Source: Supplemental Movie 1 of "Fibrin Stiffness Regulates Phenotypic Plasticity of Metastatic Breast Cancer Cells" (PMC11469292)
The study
The authors grow DU4475 cells, a human triple negative breast cancer line used as a model of circulating tumor cells, inside 3D fibrin gels of two stiffnesses (10 mg/mL, "soft"; 30 mg/mL, "stiff"), and compare them with cells in Matrigel and in suspension. They examine shape, growth, gene expression and cytoskeleton.

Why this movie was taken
It is the live imaging part of the description of cells in the stiff gel. Single cells were embedded in 30 mg/mL fibrin and cultured for 7 days before filming; the standard fibrin culture medium contains aprotinin, which blocks breakdown of the gel. The multicellular clusters that grow in the gel are called spheroids. Single panel, transmitted light, 20x objective, no fluorescent marker, so grey levels do not report any particular molecule. Kept at 37 °C with CO2. One frame every 10 min for 1.5 h; the printed clock (hh:mm) runs from 00:00 to 01:30. Scale bar 50 µm.

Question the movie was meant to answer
What, if anything, changes in the spheroid and at its surface over 1.5 h, and on what time scale?

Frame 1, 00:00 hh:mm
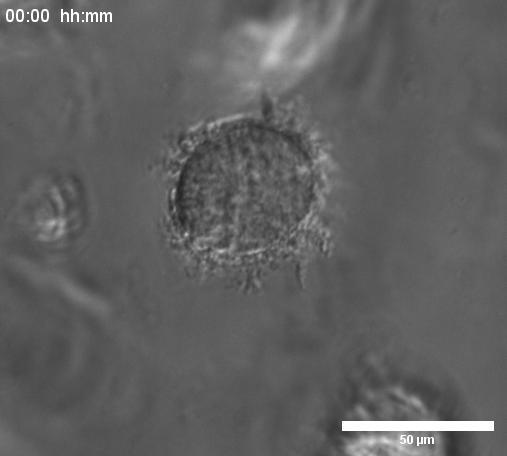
DU4475 cells, which grow loosely in suspension, have here been confined for a week in dense fibrin, a mesh whose pores are far smaller than a cell (mostly below 1 µm in other 20–50 mg/mL gels [PMC6164849]). A dividing cell must make room by pushing the fibres aside, pulling on them through adhesions, or digesting them, and aprotinin, if present as in the standard medium, would restrain plasmin-driven digestion. Daughters therefore tend to stay together as a spheroid, while the outermost cells can still probe the mesh with actin-based protrusions or pressure-driven blebs. Filming every 10 min tests whether that surface is active while the slower-growing body holds its form.

At the start, the spheroid is a compact, nearly round body about 45 µm across, its cells packed so tightly that individual borders cannot be resolved, as expected if cohesion and gel confinement round it up. Around most of its circumference lies a ragged fringe of fine projections and granular material, mostly 5–12 µm deep. It includes one dark, tapered spike at the upper edge and, reaching farthest into the gel at about 14 µm, a forked projection below the middle, with a slender one to its right. These are probably cell protrusions, but blebs, shed vesicles or debris, or remodelled fibrin could look similar without a label. Whether they extend, retract or stay fixed should help separate these; one frame cannot.

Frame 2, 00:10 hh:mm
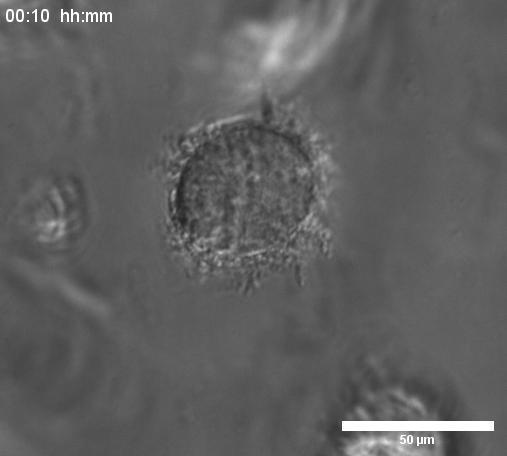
The spheroid holds its size and outline over these 10 minutes. That fits a cohesive cell mass held in a stiff mesh: growth by division takes many hours, so none should be measurable yet, and no cell visibly leaves or rounds up to divide.

The fringe keeps its overall layout. The tapered spike remains at the same place on the upper edge, and the fork below the body keeps its base and reach. The slender projection on the lower right keeps its base too, but the faint end of its tip has weakened, so it may have drawn back by about a micrometre. In other breast cancer cells, individual blebs expand within about 30 seconds and retract within about 2 minutes [PMC9016622], so persistence argues against the spike and larger projections being single blebs. Long-lived, perhaps anchored protrusions would fit, but so would trapped debris or remodelled fibrin.

The fine grain inside the spheroid has shifted somewhat more than its border, probably through organelle movement or small cell adjustments, although a slight focus change could contribute. Faster protrusion cycles could be missed between frames.

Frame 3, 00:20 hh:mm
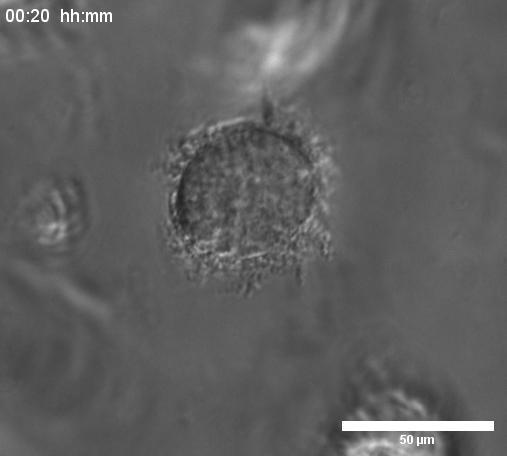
The spheroid's cells keep rearranging their contents inside a boundary that stays put. The grain of the interior has changed again, by about as much as in the previous interval, and the dark vertical streak that ran through the middle at 00:10 has broken up, yet the spheroid's rim and diameter are the same. The whole field, neighbours included, has drifted by about 0.7 µm, but the sharpness of the body has not changed, so a focus shift now seems a weaker explanation than it did earlier. Organelle transport and small shape changes of cells stacked through the depth are more likely, though without visible cell borders the two cannot be separated.

At the surface, the tapered spike has kept its position and length for 20 minutes, as an anchored protrusion or inert material in the gel would. The forked projection below the middle also keeps its reach. The slender projection on the lower right is fainter at its end and now reaches roughly 1–2 µm less far than at 00:00. Slow loss of actin at the tip would explain this, although a tip tilting out of focus would shorten it in the same way.

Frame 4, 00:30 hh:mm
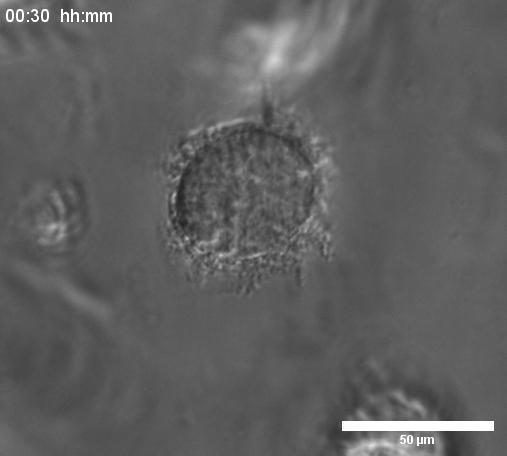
The spheroid's cells still move their contents or shift slightly against one another, while the mass as a whole stays locked in its cavity. The clearest change is near the lower left of the body, where a pale curved line and a faint line, roughly 10–15 µm long and running inward from the lower rim, have both gained contrast. Neither is new: both could already be made out at 00:00 in the same places. Lines that hold their position for 30 minutes while the grain around them changes could be stretches of cell–cell border, since their spacing is about that of a cell. Aligned granules or a fold at a different depth could look the same.

The outer boundary has not followed this internal change: the rim keeps its diameter and the spike keeps its base and length. The slender lower-right projection stays at the shorter length it had at 00:20, with neither regrowth nor further loss, and the fork beside it still reaches about 14 µm from the rim. After 30 minutes, that favours long-lived protrusions that change slowly at their tips over rapidly cycling ones, though inert material remains possible for the spike.

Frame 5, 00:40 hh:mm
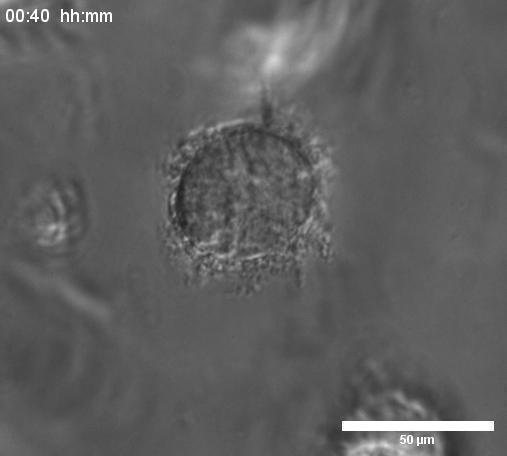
The cells near the top of the spheroid have changed shape or moved their contents enough to bring new internal structure into view, while the mass as a whole stays in place. Two dark, roughly parallel lines now run inward from just beneath the upper rim for about 10 µm. The left one has been there since 00:00; the right one has come together only now, where separate dark spots lay at 00:30. They could be cell–cell borders or narrow clefts turning edge-on as packed cells shift. They lie only about 5 µm apart, so a cell between them would have to be thin or wedge-shaped; folds or aligned organelles remain possible.

The pale curve and inward line at the lower left have both persisted, which makes a stable interface there more likely than a chance alignment of moving granules. The rim, spike and slender projection have not measurably moved, while the fork below the middle has a fainter shaft and has begun to lose reach, by less than a micrometre. The internal rearrangement therefore produces no visible outward push on the gel over 10 minutes.

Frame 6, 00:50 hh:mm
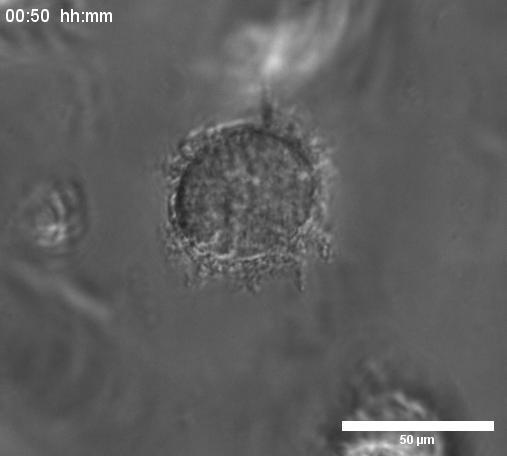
The outer cells are changing two neighbouring projections in opposite directions. The slender projection on the lower right has lengthened by about a micrometre and is better defined at its tip, recovering most of the reach it lost early on. The fork below the middle is losing its left prong, which has faded and shortened by about a micrometre, while the right prong keeps its contrast. Slow actin assembly at one tip and disassembly at the other would fit. A focus change across the whole region would be expected to alter both in the same sense, though separate tilting of each projection remains possible. The spike and rim have not moved.

Inside, the two dark lines beneath the upper rim look more granular but keep their places and almost all their contrast, so they have lasted rather than dispersed. That keeps a border or cleft between packed cells possible, alongside a fold. A short dark streak left of centre has strengthened, probably as organelles moved. The lower-left pale curve is still there, and the inward line beside it is only slightly fainter, so both remain candidates for a stable interface.

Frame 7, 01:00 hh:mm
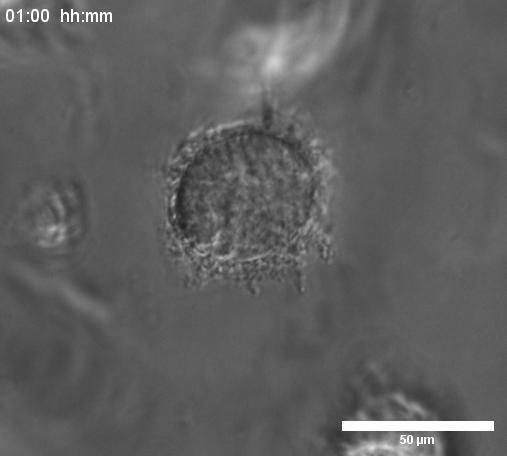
The outer cells have largely withdrawn one prong of the fork below the middle, so that a single tapering projection now stands where two did. The left prong had already dimmed at 00:50; its site is now nearly smooth, while the right prong keeps its place and contrast. Loss of one branch while the other stays sharp fits slow actin disassembly and retraction of one protrusion better than a general loss of focus, although the lost branch could have tilted away. The slender projection on the lower right keeps the length it reached at 00:50. The rounded contour on the upper-left shoulder, the spike and the rim stay put, so remodelling is local and the cell mass has not advanced into the gel.

Inside, the grain keeps shifting around structures that hold their places. The two dark lines beneath the upper rim run at about the same position and spacing as at 00:40, which favours a lasting interface, cleft or fold over chance alignment of organelles. A small bright granule near the middle has dimmed, perhaps by leaving focus. The lower-left pale curve persists and is sharper.

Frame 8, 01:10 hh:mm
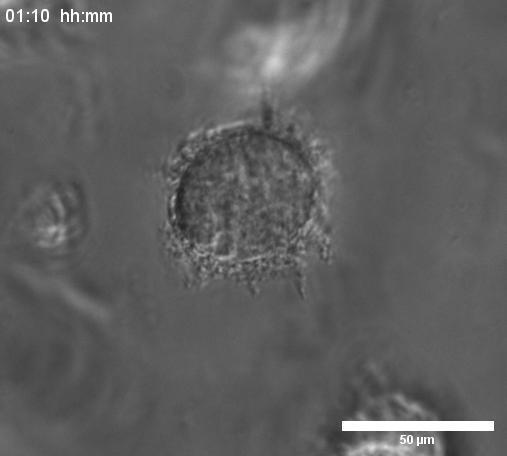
The spheroid's cells have shifted enough to bring a more complete contour into view at the lower left: the persistent pale curve now joins a rounded outline about 6–7 µm wide and 9 µm tall, just inside the rim. Its persistence supports a real interface, perhaps the edge of a small cell, a bleb pressed between neighbours or a vacuole. A fainter arc has also appeared right of centre, possibly another cell edge. Beneath the upper rim both dark lines remain in place, the left one a little weaker, so a lasting pair of interfaces or folds is still a fair reading.

At the surface, the slender projection on the lower right reaches about 2 µm farther into the gel and looks straighter. Slow actin-driven extension along a gap in the fibrin would fit, although a tip tilting into focus could add apparent length. Its neighbour below the middle, the prong left from the fork, is slightly thinner but keeps its reach. The spike and rim hold still, so any probing is local, without advance of the cell mass.

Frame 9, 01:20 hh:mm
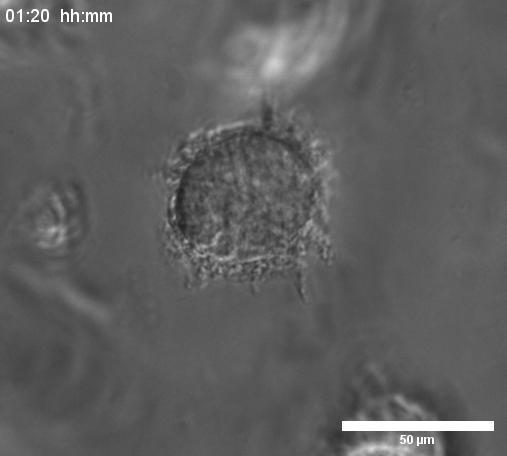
The spheroid's cells keep shifting their contents around a few structures that hold their place. Beneath the upper rim, the two slanted dark lines are still visible, about 5 µm apart, 40 minutes after the right one came together. Their persistence suggests lasting interfaces or folds, although borders cannot be confirmed without a membrane label. The rounded lower-left contour also persists, whereas the arc right of centre has blurred into the grain and is a weak candidate for a cell edge. The bright granule near the middle, dim since 01:00, is bright again at the same spot to within about half a micrometre, so it is probably a fixed structure passing in and out of focus rather than a travelling vesicle.

At the surface, the slender lower-right projection keeps its recent extension and has added perhaps another micrometre at the tip, which makes a momentary focus effect less likely. The short projection below the middle looks thinner and fainter, possibly from slight withdrawal or tilt. The spike and rim stay fixed, so neighbouring sites may remodel independently without moving the cell mass.

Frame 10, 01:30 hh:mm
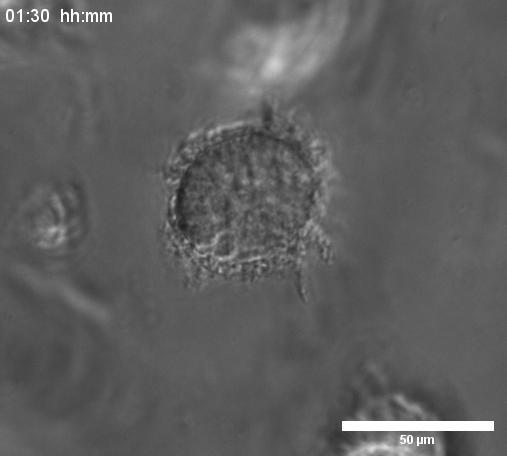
At the surface, the outer cells have probably finished withdrawing one protrusion: the last prong of the fork below the middle, already faint at 01:20, can no longer be made out. The fork has gone one prong at a time since about 00:40, which fits slow actin disassembly and retraction better than fixed debris, although tilting out of focus could hide it too. Its slender neighbour on the lower right keeps its length and reach, so any withdrawal is local.

Inside, the rounded lower-left contour is now a nearly closed loop, which strengthens the case for a real interface around a small cell, a trapped bleb or a vacuole. Beneath the upper rim, the paired lines, in place since 00:40, have broken into several short streaks and pale granules, the largest change there in any interval, so their identity as borders remains unproven.

Over the 90 minutes, then, contents shift within 10 minutes and some protrusions change over tens of minutes, while the rim and spike stay put. The spheroid shows no measurable growth or cell escape, consistent with stiff confinement, though this movie has no softer gel for comparison.

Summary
Tightly packed DU4475 cells form a round spheroid about 45 µm across in dense fibrin. Cohesion and gel resistance probably maintain its shape, while outer cells can still probe the matrix. From 00:00 to 01:30 its diameter and outline barely change; a shift of about 2.5 µm shared by neighbouring cells and the surrounding field is drift, not migration. Inside, the grain changes gradually between 10-minute frames, as moving organelles or small cell shape changes would cause, around structures that last. A rounded contour just inside the lower rim is partly visible from the start; its left side sharpens and its top closes, giving a nearly closed loop at 01:30. Two dark lines beneath the upper rim last from 00:40 to 01:20, then break up.

Protrusions change over tens of minutes. Allowing for drift, the slender lower-right projection shortens by roughly 1–2 µm by 00:20, holds until 00:40, then lengthens by about 4 µm by 01:20. Its forked neighbour loses its left prong between 00:40 and 01:00 and its right prong between 01:10 and 01:30. The upper spike keeps its place and its length to within about 1–2 µm, so it could be anchored or inert. No division or escape is visible, although a division inside the body would be hard to recognise without cell borders.

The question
The movie answers this partly. The surface and interior change while the overall form does not. Internal texture differs within 10 minutes, and individual projections lengthen, thin or disappear over about 20–50 minutes. The frames at 00:20, 00:50, 01:10 and 01:20 show the lower-right extension; 00:40, 01:00, 01:20 and 01:30 show its neighbour's loss. Comparing 00:00 with 01:30 shows the stable diameter. Ten-minute sampling would miss rapid blebbing, and one focal plane cannot always separate retraction from tilting. Without labels, protrusion type and cell borders stay uncertain. One spheroid, with no soft gel, cannot show that stiffness causes this behaviour.

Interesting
1. Neighbouring projections have opposite fates: one lengthens at roughly 0.1 µm per minute while the other disappears one prong at a time. Outer cells may regulate actin and adhesion locally, or fibrin gaps may guide them. I am moderately confident in the change and less so in its cause. Fast 3D imaging of F-actin, membrane and labelled fibrin, with Arp2/3, formin or myosin II inhibition, would test this.

2. The rounded contour near the lower rim, about 7 µm wide, becomes a nearly closed loop. It could be a vacuole, a bleb pressed between neighbours, a small cell or a developing lumen. I am confident that it persists, but not of its identity, nor whether it forms or only comes into focus. Membrane, nuclear and fluid-phase dyes in confocal stacks would distinguish these.

3. The interior rearranges without moving the rim. Cells may shift past one another inside a mechanically fixed boundary, or only organelles may move. My confidence in cell movement is low. Tracking nuclei and mitochondria, alongside fibrin displacement measured with embedded beads, would separate these and reveal hidden forces.

